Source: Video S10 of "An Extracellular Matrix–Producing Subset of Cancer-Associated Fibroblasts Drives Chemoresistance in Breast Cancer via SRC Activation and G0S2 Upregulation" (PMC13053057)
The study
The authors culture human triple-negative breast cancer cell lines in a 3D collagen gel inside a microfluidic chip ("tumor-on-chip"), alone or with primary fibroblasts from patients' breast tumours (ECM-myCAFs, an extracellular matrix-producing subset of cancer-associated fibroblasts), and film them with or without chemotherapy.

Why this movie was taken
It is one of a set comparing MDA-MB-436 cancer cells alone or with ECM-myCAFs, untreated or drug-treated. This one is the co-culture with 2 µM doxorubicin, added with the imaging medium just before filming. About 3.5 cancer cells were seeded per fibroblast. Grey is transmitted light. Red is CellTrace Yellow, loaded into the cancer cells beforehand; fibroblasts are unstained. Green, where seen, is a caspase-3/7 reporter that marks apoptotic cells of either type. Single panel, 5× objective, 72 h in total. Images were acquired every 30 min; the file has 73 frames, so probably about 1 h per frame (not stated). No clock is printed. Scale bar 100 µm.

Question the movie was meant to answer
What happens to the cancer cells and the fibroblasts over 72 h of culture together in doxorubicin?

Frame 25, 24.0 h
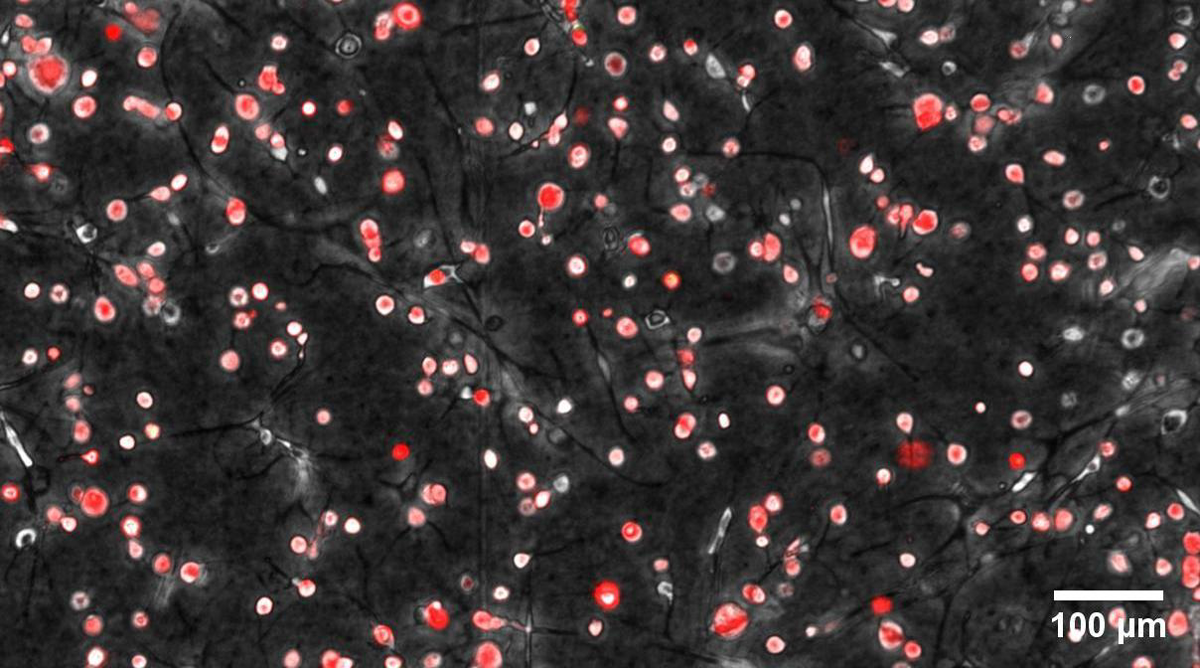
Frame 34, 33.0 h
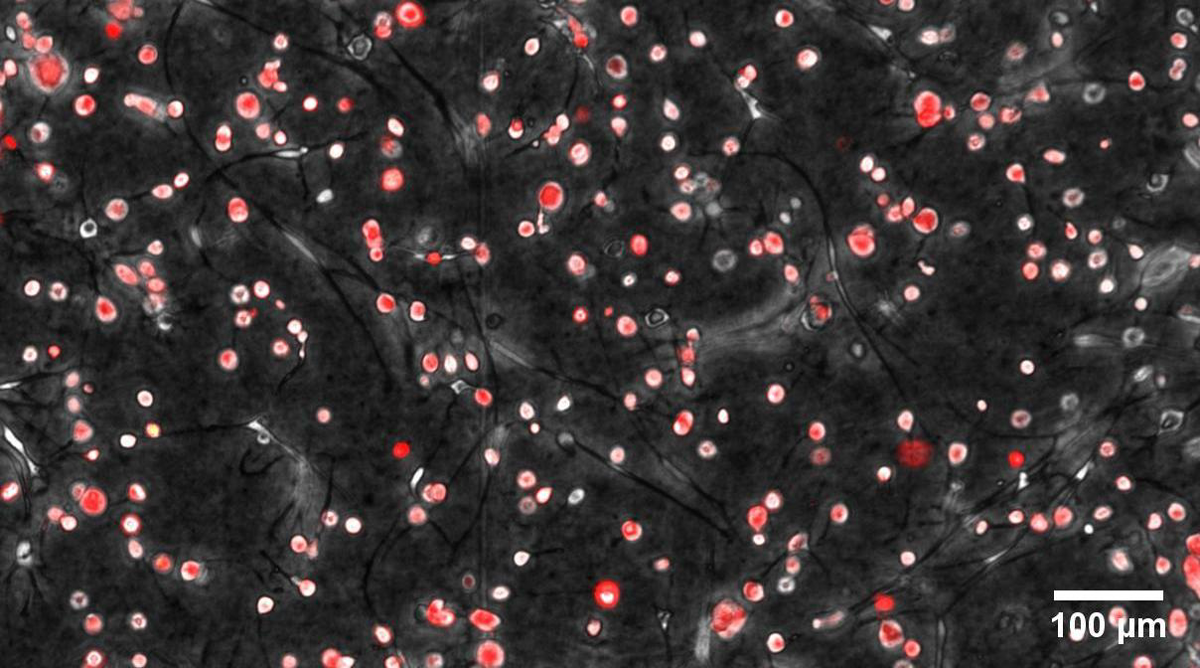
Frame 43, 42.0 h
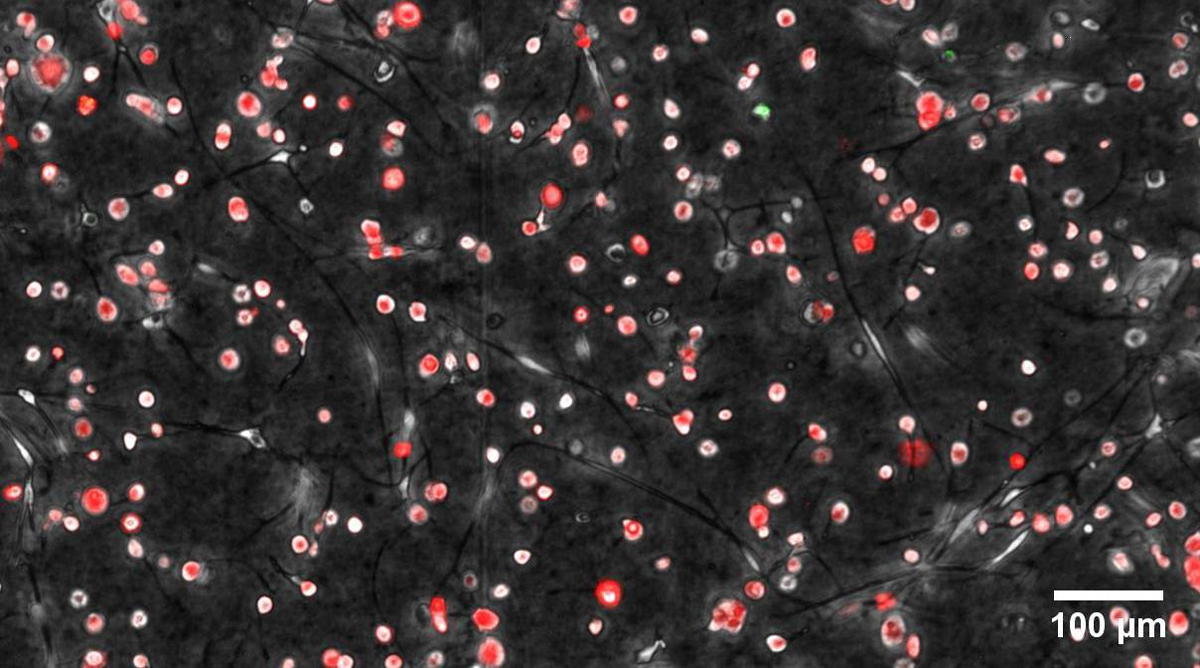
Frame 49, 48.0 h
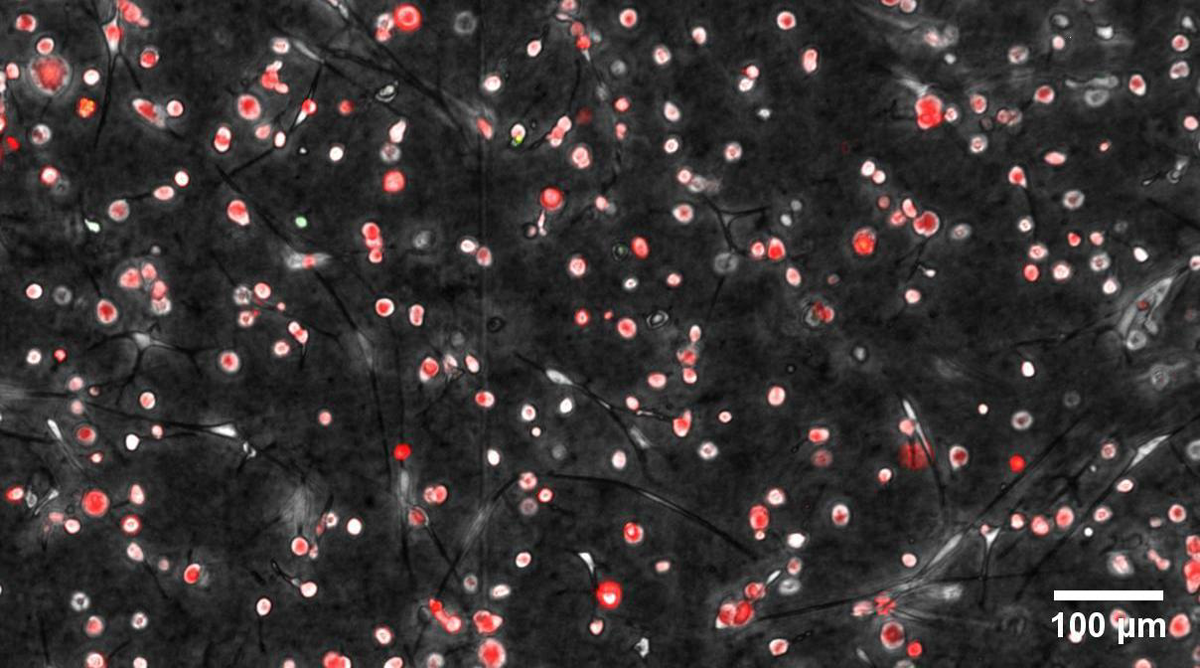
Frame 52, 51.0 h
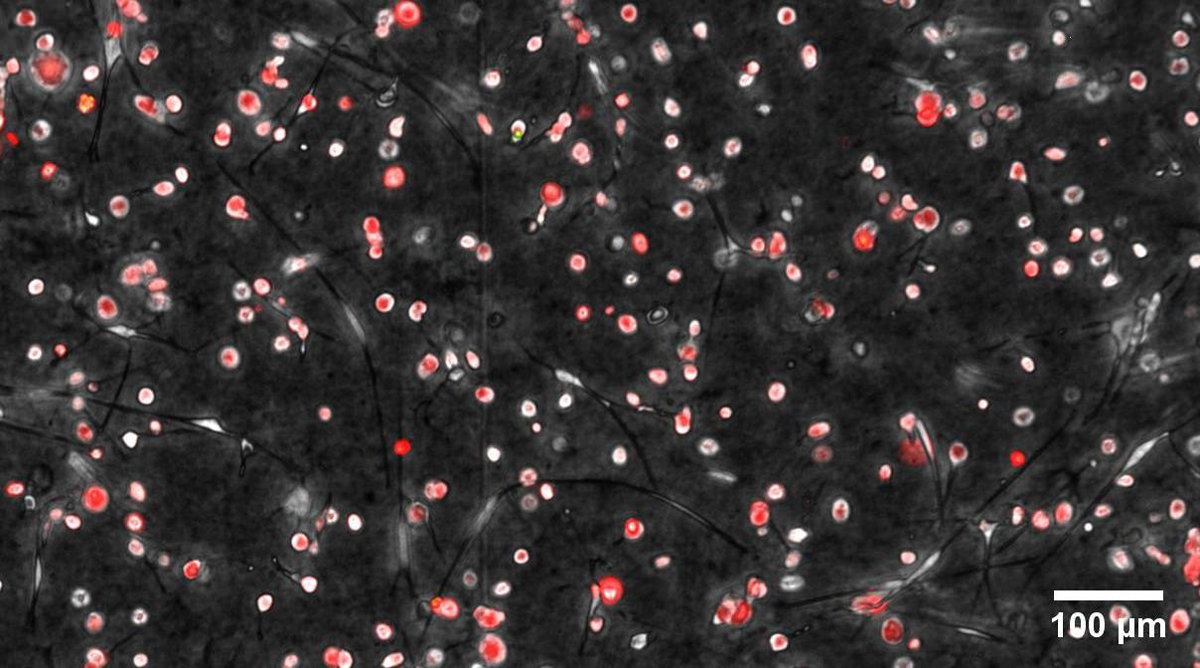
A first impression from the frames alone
Several compact fibroblasts re-spread within the same few hours, about 30-37 h into doxorubicin. Seen: the fibroblast beside the upper group is compact for most of the first day, becomes a spindle at 30-32 h and has long arms by 33-34 h. A small round body right of the star-shaped fibroblast elongates at 33-34 h and then migrates. The round body left by the star-shaped fibroblast becomes pointed at 34 h and has short processes at 37-41 h. The hollow, compact fibroblast under the cluster grows legs by 37 h. The notes describe some of these separately but not their shared timing. Inference: a common cue may have acted, such as falling free drug through uptake or breakdown, recovery from an early stress response, or a local change in gel tension or paracrine signals. Chance is possible with only about four cells in one region.

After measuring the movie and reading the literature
Fibroblasts re-spread near 30 hours without drug too
Two of four named tumour fibroblasts clearly grow arms again about 27-37 hours into doxorubicin, but a third soon turns on its death reporter, and fibroblasts in the one untreated film examined re-spread in or near the same hours, so the timing does not point to the drug.

The claim needs re-spreading to be shared, and specific enough to suggest a cue tied to the drug. The second part fails first: the untreated co-culture does it too. In S8 two hollow fibroblasts open out at 27-32 h and a third, compact for some 36 h, at 41-46 h. S8 also has a field-wide rise in dark process length peaking at 28 h, in 20 of 50 tiles against 7.8 expected. A focus or handling change may contribute, since its frames also differ more at that time.

In the doxorubicin film the four named cells are not equal. The cell beside the upper group grows long arms at about 27-35 h, though it kept one leg before. The hollow cell under the cluster puts out legs at 35-37 h, then breaks up or leaves the plane. The small round body had arrived from defocus and was round for only some six hours; it elongates and migrates without a gain in process length. The body left by the star-shaped cell makes one short point, then turns caspase-positive at 43 h. So process length rises in 2 of 4 named cells, or 3 of 5 with a distant cell that I found in mid-field.

Two measurements speak partly for the reader. Mean process growth in S10 at 28-37 h exceeds a time-shifted null (p=0.002), and the left side of the field lengthens between 28 and 36 h. Against it, tiles do not share a time of greatest growth (8 of 50, p=0.52), the shape detector finds no peak (0 of 22 strict events; weak test), and a spindle neighbour rounds by 25 h and becomes caspase-positive at 47 h. Drug-treated fibroblasts alone, in S14, show no peak (9 of 50 tiles).

The best account is ordinary extension, retraction and drift through focus, with some neighbouring events grouped together (about 70%). A timing effect shared by the co-cultures, biological or optical, is possible (about 17%). Falling drug or recovery from drug stress is unlikely (about 4%) and untested: there is no drug measurement, replicate field or z-stack. My scoring was not blind, and covers one treated and one untreated field.

The nearest paper I opened reports protrusion and retraction of fibroblasts in 3D collagen without drug (PMC2764386). What would be left as new is the timing, which is not established. In the source paper, Figs 2-4 and Supplementary Fig. S2 plot or show death, survival, early proximity and 0/72 h stills, not re-spreading under doxorubicin.

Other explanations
(a) Timing shared by the co-cultures, from culture age, chamber handling or a focus shift: about 17%. For: S8 peak at 28 h and modest S10 growth at 28-37 h; raised S8 frame differences at about 27-31 h, which fit a real or optical disturbance. Against: S10 tiles show no timing excess; S14 does not peak; one field each.
(b) Out-of-plane motion read as spreading: about 9% as main cause. For: cell 2 arrives from defocus, cell 4 breaks up out of plane. Against: cells 1 and 5 lengthen arms in focus.
(c) Drug cue (falling free drug, recovery from early drug stress): about 4%. For: only the 3 of 5 gains and the S10 mean growth. Against: stronger peak without drug; nine unstained caspase-positive bodies in S10, first seen at 19, 35, 40, 43, 47, 54, 58, 63 and 68 h, against three in S8, so death continues after the supposed relief. Some unstained bodies could be faded cancer cells.
For cell 3 alone, a shape change before apoptosis is seen; what drove it is untested.

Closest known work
Nearest, opened by keyword: PMC2764386: ocular fibroblasts in 3D collagen go from round to star or spindle by about 6 h and keep extending and retracting, remodelling about 30-80% of their area per 15 min. Same: drug-free protrusion cycling in collagen. Differs: 15 h, no cancer cells or drug, no late rounding and re-spreading. Left as new: only the 27-37 h timing, which is not established.
PMC4489912, opened by keyword: 3 uM doxorubicin remodels actin and detaches mouse fibroblasts in 2D; recovery not shown in the passages read.
PMC6170572, abstract only: recovery from apoptosis; the re-spreading cells here showed no caspase signal beforehand.
PMC8034728 and PMC6342997, abstracts only: tumour-on-chip death mapping; cancer cells migrating on fibroblast protrusions.

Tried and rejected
1. Aspect-ratio event detector: misses arm growth, counts debris; weak evidence only. 2. Arm length per soma: often zero where arms were visible; replaced by 60-px windows. 3. First dark-ridge threshold, about 20% of field: too loose. 4. Fibroblast at (434,280) carrying a red body: not the named cell. 5. S10 track 31 at (281,435): another cell arrives beside a persisting round body. 6. S8 (965,71), which I had counted before: hourly frames show a spindle arriving after the body fades; withdrawn. 7. S8 track 335: faintly red ring with a passing fibroblast. 8. S10 late case at (440,395): may not be the same cell; not counted. 9. My earlier statement that unstained caspase-positive bodies begin at 35 h missed one at 19 h; corrected. 10. S10 (1085,425): looks spread at 13-16 h, but local process length shows no clear step (501 to 537 px); not counted.

